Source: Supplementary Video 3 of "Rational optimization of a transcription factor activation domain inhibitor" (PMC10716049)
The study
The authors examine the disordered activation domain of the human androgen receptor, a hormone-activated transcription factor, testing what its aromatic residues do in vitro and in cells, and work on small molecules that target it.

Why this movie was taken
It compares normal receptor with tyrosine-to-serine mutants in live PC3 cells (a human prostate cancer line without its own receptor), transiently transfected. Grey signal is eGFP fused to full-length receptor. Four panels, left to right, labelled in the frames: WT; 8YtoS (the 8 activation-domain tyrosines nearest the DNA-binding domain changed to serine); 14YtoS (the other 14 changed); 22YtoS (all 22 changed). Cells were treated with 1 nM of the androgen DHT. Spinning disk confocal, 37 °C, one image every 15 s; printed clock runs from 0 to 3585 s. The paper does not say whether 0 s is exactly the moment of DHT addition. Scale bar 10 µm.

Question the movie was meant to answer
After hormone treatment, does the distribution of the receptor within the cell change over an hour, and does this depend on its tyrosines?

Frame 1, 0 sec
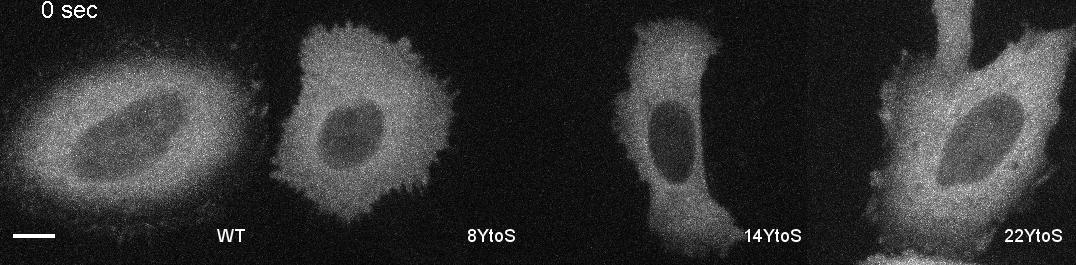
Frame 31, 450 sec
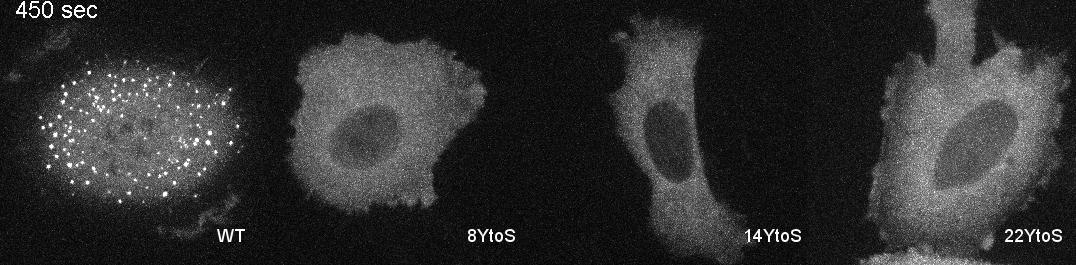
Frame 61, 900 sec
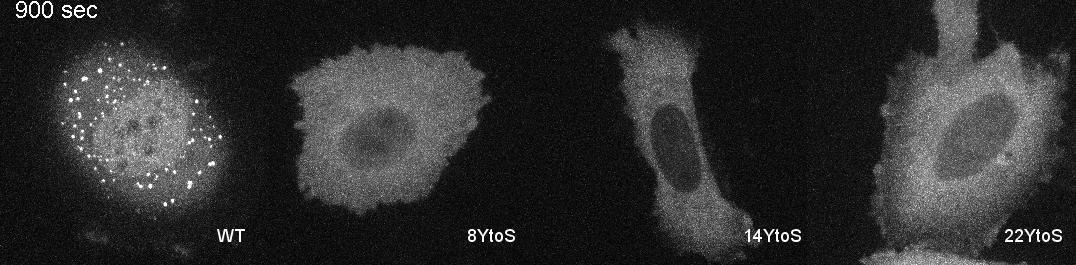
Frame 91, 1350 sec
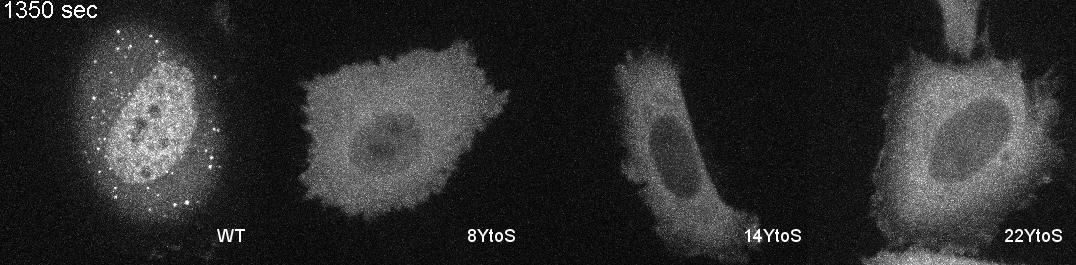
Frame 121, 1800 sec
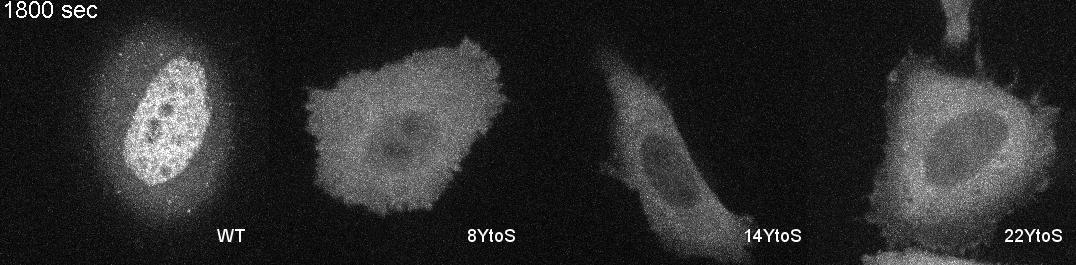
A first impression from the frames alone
Foci outlast the diffuse receptor level at which they formed. Frames: foci nucleate in bright diffuse cytoplasm (about frames 13-21). Many are still present at frames 62-91, when the surrounding diffuse cytoplasm is visibly dimmer, and it keeps dimming while they survive. Established: an ideal one-component condensate at equilibrium holds its dilute phase near a fixed concentration. Inference: this cell departs from that, through a nucleation barrier, slow dissolution or ageing, partner proteins, or a changing hormone-bound fraction that total eGFP cannot reveal.

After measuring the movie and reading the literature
Receptor droplets outlast the level that formed them
In both hormone-treated cells with many droplets of normal androgen receptor, the droplets survived in a dimmer cytoplasm than the one they formed in, but in one of the two most of the dimming happened as they formed, and no special droplet memory is needed to explain either.

When androgen reaches these cells, the receptor gathers into cytoplasmic droplets within minutes, then fills the nucleus while the droplets vanish. The first reader noticed droplets surviving in cytoplasm dimmer than that which produced them, and inferred a departure from ideal phase separation. The deciding test, a readout of how much receptor carries hormone, cannot be run on these movies, so any mechanism here is inference.

The survival itself is real in two of two focus-rich wild-type cells and in the one deltaNLS cell. In the main cell, foci appear when diffuse signal is about 80 units, and many remain at 63-66. In the second, foci appear at 78; half of peak focus signal remains at 51 and a tenth at 44. In the deltaNLS cell, diffuse signal falls from about 90 to 65 with bright foci throughout. None of the three mutant panels shows such a burst of foci.

The timing in the main cell differs from the description. Diffuse signal drops from 81 to 65 in the three minutes when foci grow, then stays at 66.5 ± 1.0 from frame 23 to 75 while focus signal falls 59%. That resembles ideal buffering. I hold it loosely: a matched ring declines about 5%, unmatched rings more, and haze from the brightening nucleus could hide a further fall. The other two cells show no plateau. Bleaching is unlikely, since the 8YtoS panel keeps its total signal.

Why should forming and surviving levels differ? The simplest answer is that total eGFP counts receptors with and without hormone. Before hormone acts, 80 units sit there without condensing, so 80 is no threshold. In the second wild-type cell, cytoplasm with few foci dims alongside as the nucleus fills, so import drives much of that fall. An ideal model with gradual hormone conversion, import and one threshold reproduces both wild-type cells reasonably. It misses the main cell's late tail, and thresholds from 20 to 64 fit that cell equally well. It therefore shows that memory is unnecessary, not that it is absent. A nucleation barrier or partner proteins may contribute. Hardening is unlikely: deltaNLS droplets recover 94% after bleaching, although wild-type foci were not bleached.

The paper already draws the scheme: hormone frees the receptor, free receptor exchanges with condensates and is imported, and wild-type condensates are 'transient' (Extended Data Fig 4a). I found no plot of the diffuse level. Unclamped dilute phases in mixtures are established theory (PMC8289413). What is left is a small quantitative addition in three cells and an open question about memory.

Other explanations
These can act together.
1. Partner-dependent (heterotypic) threshold: about 35% as a contributor. For: main-cell tail, unclamped fall in Video 1 and slow fall in deltaNLS; such systems need not buffer (PMC8289413). Against: a falling unliganded pool gives the same. No partner is imaged.
2. Nucleation barrier: about 35% as a contributor to the initial drop. For: near-simultaneous foci, then 81 to 65. Against: gradual hormone loading gives the same curve; not separable here.
3. Slow dissolution out of equilibrium: about 20%, mainly the last small foci. Against: deltaNLS FRAP half-time 2.3 s, although exchange is not dissolution.
4. Ageing or hardening: about 5%. Against: deltaNLS droplets recover 94% at 1 h and 24 h, and WT foci disappear. WT foci were not bleached.
5. Optical cause (thickness, focus, haze) as the main cause of the apparent mismatch: about 15%. Bleaching is unsupported. Contraction and haze could alter the main-cell near-plateau, but hardly produce the 45% fall in the flatter Video 1 cell while its nucleus brightens.

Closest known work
Nearest: PMC10716049 (source, opened in passages and figures): same transient condensates and hormone-gated scheme; lacks the dilute-phase measurement. Nearest for the principle: PMC8289413 (opened in passages): homotypic systems clamp the dilute phase, heterotypic ones need not; it cites Choi 2019 and Riback 2020 (not opened). Simulations, not this receptor.
PMC9841400 (opened in passages): AR foci form with androgen, are lost reversibly and reform when DHT is added back; MED1 lowers the droplet threshold in vitro. Foci counted are nuclear; passages read give no dilute level over time.
PMC4776155 (opened in passages): GFP-AR import in PC3 cells modelled with the nucleus as one-way sink; no condensate analysis found.
PMC11506798 (opened in passages): AR phase-separation review; words searched gave nothing on cytoplasmic focus lifetime.
PMC6853983, PMC13159163, PMC12642399 (listing only): ligand-driven AR homodimer dissociation; nucleation rates; import receptors remodelling the dilute phase.
Left as new: only the measured dilute level against focus signal in 2 WT cells and 1 deltaNLS cell.

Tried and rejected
Bleaching as cause of dimming (8YtoS panel stable; WT bleaching not measured separately). Repeated frames. Saturation as cause of persistence (fewer saturated pixels late). One mask setting creating the near-plateau (five settings agree), but matched rings fall about 5% and haze correction would steepen it. Hysteresis as a requirement (a no-hysteresis model suffices). Using the fitted threshold as a measurement: withdrawn, since 20-64 fit alike. Detector on main frames 150-240 not used: nuclear ellipse is rough, values contaminated. The whole-panel WT counts of a check include nuclear texture late on, so only frames 15-62 are used. Video 2 frames 24-28 have a transient background shift (15 to 31), and late nuclear and focus values there are affected by cell rounding and ellipse placement; not interpreted.

